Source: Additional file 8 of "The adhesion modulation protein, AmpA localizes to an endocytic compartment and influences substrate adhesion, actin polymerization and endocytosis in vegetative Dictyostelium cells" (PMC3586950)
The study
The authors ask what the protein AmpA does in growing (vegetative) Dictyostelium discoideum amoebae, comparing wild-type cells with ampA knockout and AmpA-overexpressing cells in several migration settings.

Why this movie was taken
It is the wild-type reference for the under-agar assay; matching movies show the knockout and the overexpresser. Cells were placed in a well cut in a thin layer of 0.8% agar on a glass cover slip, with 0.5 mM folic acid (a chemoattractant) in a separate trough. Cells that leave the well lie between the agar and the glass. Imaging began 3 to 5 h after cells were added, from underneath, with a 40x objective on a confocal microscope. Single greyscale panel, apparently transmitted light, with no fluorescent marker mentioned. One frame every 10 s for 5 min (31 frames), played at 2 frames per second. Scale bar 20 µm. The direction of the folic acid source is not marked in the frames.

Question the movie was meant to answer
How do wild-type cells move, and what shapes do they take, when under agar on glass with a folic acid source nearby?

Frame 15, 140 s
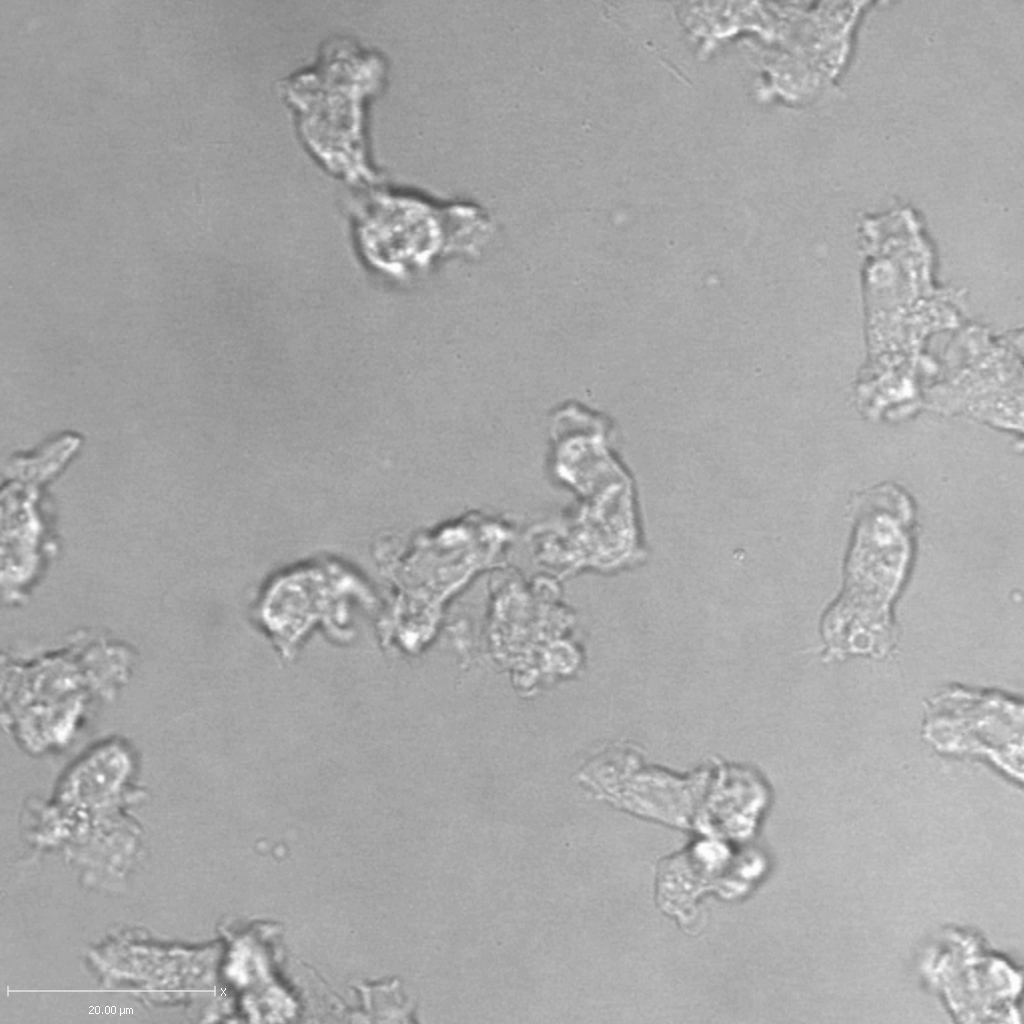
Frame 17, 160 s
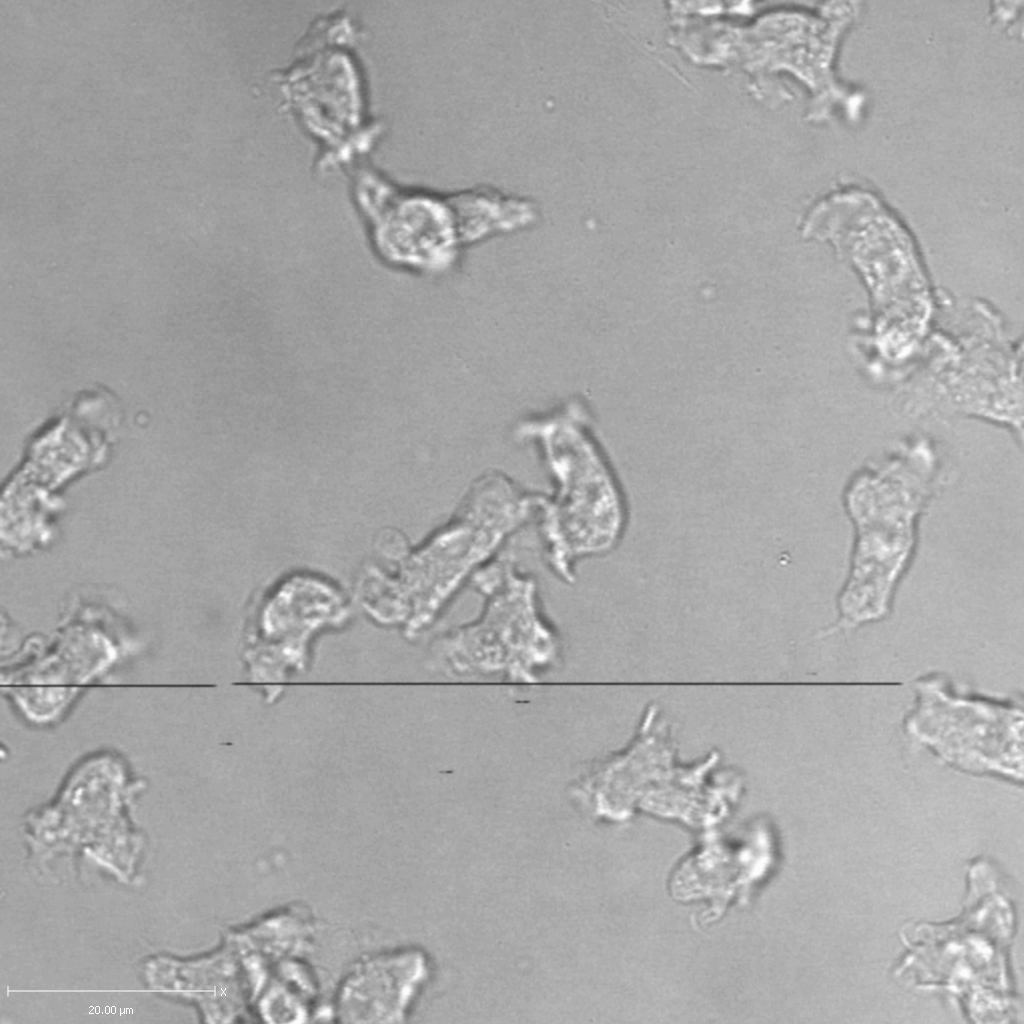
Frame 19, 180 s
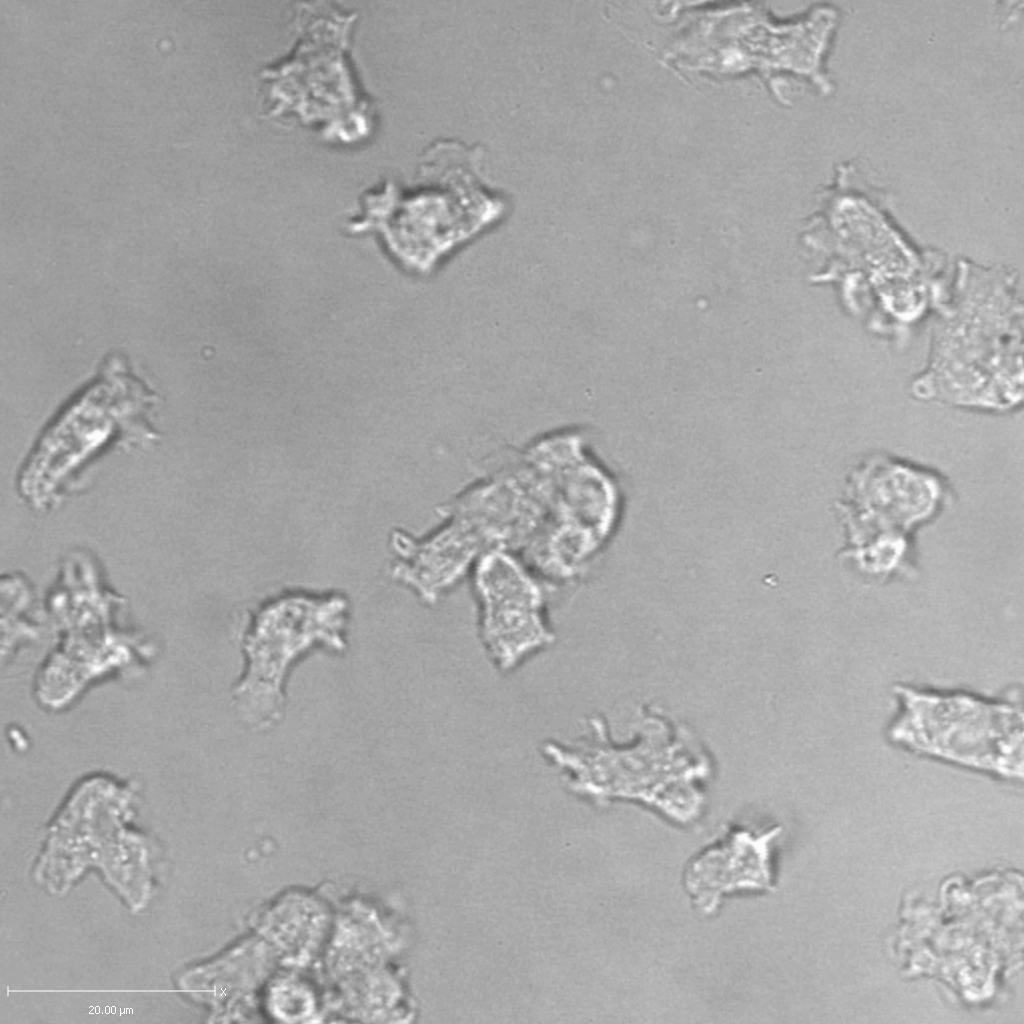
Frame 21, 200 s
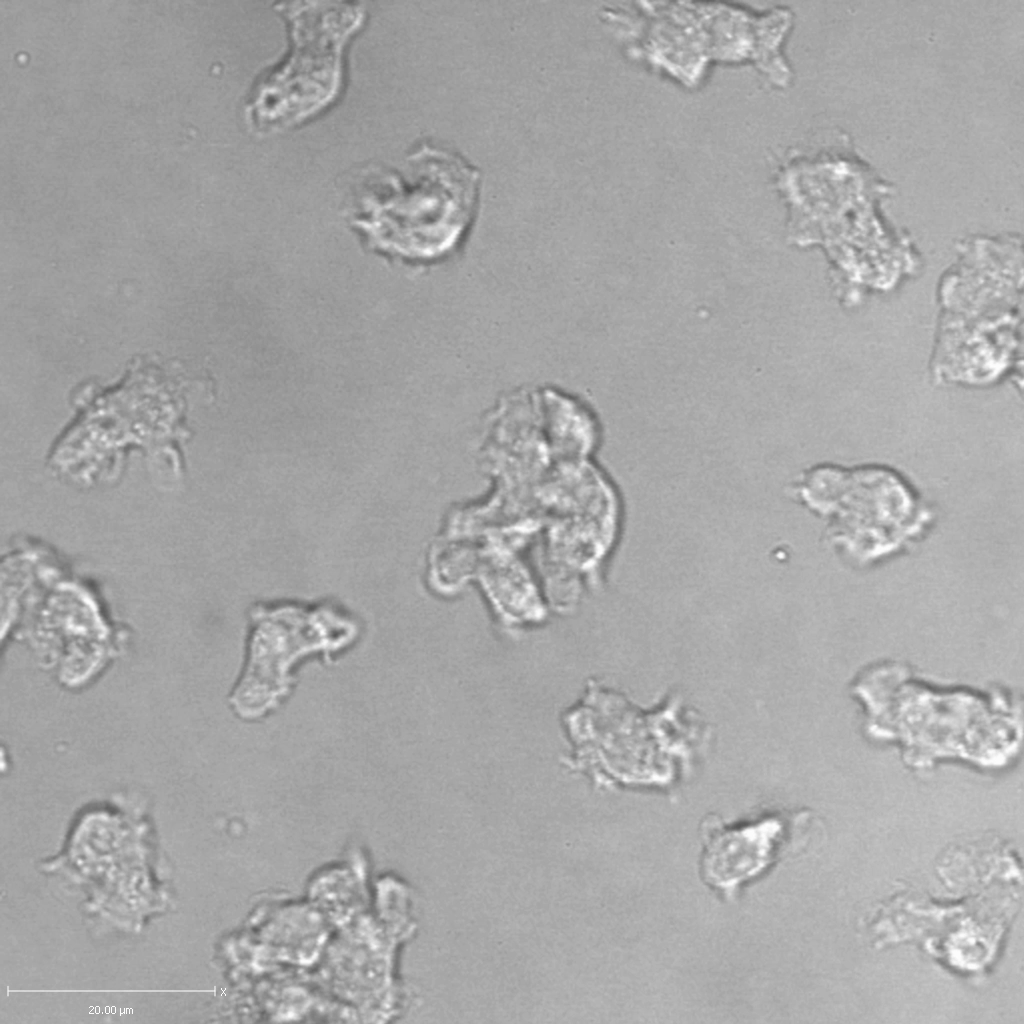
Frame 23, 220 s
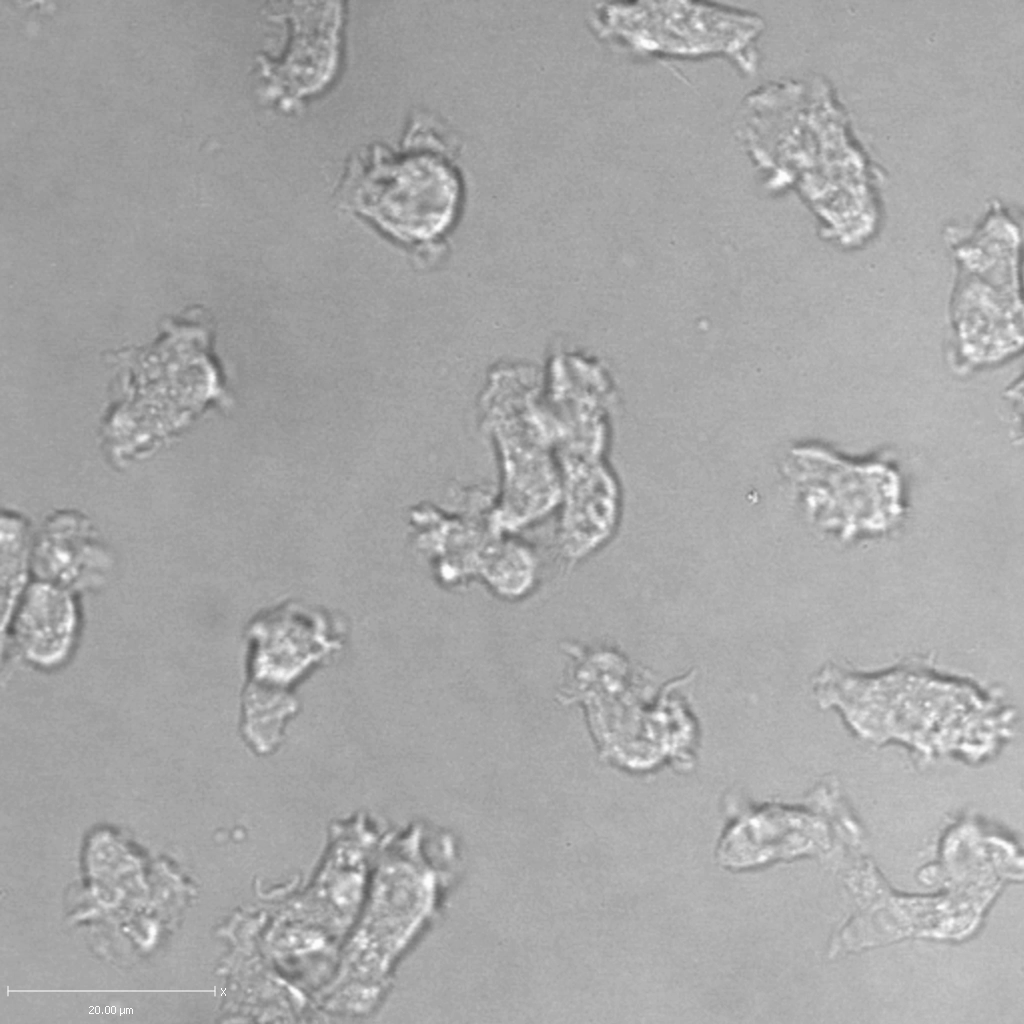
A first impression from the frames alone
Headings seem to converge on the cell-poor patch ahead instead of running parallel. The notes describe one shared direction. Read cell by cell, the later paths look convergent. The left-edge cell re-enters and goes up and rightward. The upper-right cell and the compact cell first drift up and rightward, then turn up and leftward from about 160-180 s. Central cells go nearly straight ahead. The space they approach was empty early on. A distant trough should give nearly parallel headings over a field about 100 µm wide. Dictyostelium is known to break down folate and can make its own gradients, so less-degraded folate in the empty patch could draw cells inward. Other explanations are a local source, mutual repulsion, or selection, because cells entering at an edge must move inward. Few cells are present and this is judged by eye.

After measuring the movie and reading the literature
Cells drift inward briefly, cause not shown
In the last two and a half minutes of one clip, 11 of 15 amoebae drift towards the midline while still moving up, but only 3 of 10 cells followed throughout clearly turn inward, and the pattern is too weak, in one field, to show that gaps or used-up attractant steer them.

First, what is missing or against. The folate explanation needs folate imaging, blocked degradation and a second wild-type field; none exists here. Its measurable prediction, movement towards lower local cell density, was not seen (0.27 +/- 0.59 um/min). That test would find 2 um/min in 89% of trials but 1 in only 42%. The chance explanation also has evidence against it, given below.

What is seen. Amoebae under agar move up the frame throughout, as expected with a distant folic acid trough. In the second half 11 of 15 also move towards the midline (p=0.06), against 7 of 12 in the first. Lateral speed falls with lateral position late (-0.142 per min) but not clearly early (-0.045). The turns the first reader named are real, but they are few: of 10 cells followed through both halves, 3 swing clearly inward, 3 hardly change and 4 swing outward. For those 10 the late slope has p=0.06.

How surprising is it? Simulated independent walkers rarely give so steep a slope in the chosen window (0.1-0.3%), so edge entry alone is not enough. Counting the choice of window, p is 0.02, and of axis too, 0.07. A second tracker finds the same sign in both halves, so the late start is insecure.

Is the gap the target? Undecided. Headings focus best on the top border. From starting points, 10 of 15 fit the early gap slightly better than straight up (0.66 against 0.62). There is no vertical convergence. Gaps this small should also fill by diffusion in seconds unless drained continuously, an inference from published diffusion values.

Does it repeat? Not in 3 other movies: knockout and overexpresser under agar, wild type on top of agar. None is a matched repeat.

My reading, inferred: one or two sideways runs per cell in a small sample. Wild-type chemotactic index is 0.56 and solitary cells turn every one to two minutes. One key cell turns while a neighbour pushes its rear, another after rounding up alone.

The source paper's Fig 5A starts all tracks from one origin, and its text and Fig 4 do not treat neighbours or gaps. The nearest paper opened, PMC4794234, already shows self-generated folate gradients at the millimetre scale. The drift is visible in this clip. I file it as not established beyond chance, which is less than proven absent.

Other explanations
1. Less-degraded folate in the gap (about 8%). Untested here: folate was not imaged and degradation not blocked. For: Dictyostelium degrades folate and makes its own gradients (PMC4794234); 10 of 15 late headings fit the frame-1 gap slightly better than straight up. Against: movement down the local cell-density gradient is 0.27 +/- 0.59 um/min over 71 steps. With injected bias this test finds 3 um/min in 100% of trials, 2 in 89%, but 1 in only 42%, so a strong 15-um-scale bias is excluded and a weak one is not. By inference from folate diffusion of 150-200 um2/s (PMC5095226), a gap this size evens out within seconds unless drained continuously.
2. Repulsion or contact inhibition (about 12%). For: cell 8 (1 clear case). Against: away-from-neighbours component -0.69 +/- 0.59 late, +0.67 +/- 0.52 um/min early.
3. Edge-entry selection (about 5% as main cause; contributes to cells 9, 19, 23). Simulated bias is about zero and edge-free tracks keep the slope.
4. A local source beyond the top border (about 7%). For: best focus there. Against: no vertical convergence and weak early slope.
5. Drift or image artefact (about 3%). Uniform drift cannot make opposite sides converge. Drift was not properly measured: registration was weak and the debris marker failed.

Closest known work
Nearest, PMC4794234 (opened, passages): Dictyostelium under agarose degrade folate and make a travelling self-generated gradient; the authors suggest contact inhibition may add. Same cells, attractant and confinement; starts from uniform folate and shows a millimetre-scale front. Left as new would be sideways steering into a 20-40 um gap, which this movie does not establish.
PMC5095226 (opened, passages): model fits favour self-generated folate gradients; overcrowding supported in melanoma, not in Dictyostelium. One-dimensional, no gaps.
PMC2358978 (opened, passages): turns every 1-2 min in isolated cells; explains the scatter, no gradient.
Abstract only: PMC4992739 (single cells modify cAMP, model), PMC5821085 (secreted repellent AprA), PMC7213982 (contact following).

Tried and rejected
Automatic marker propagation mixed touching cells; replaced by hand centroids. A contact-skipping tracker gives late -0.191 (n=9, p=0.001) and early -0.135 (n=8, p=0.06), and -0.142 overall (n=17). This counts against my chance reading in sign, and against the claim that convergence starts late. Late pair approach at 20-100 um (-1.8 to -4.2 um/min) also points to convergence, but pairs share cells and include edge-entering ones. My earlier statement that points near the gap fit no better than parallel came from test points and track midpoints; the direct test from starting points is slightly in favour of the gap, so it is withdrawn.

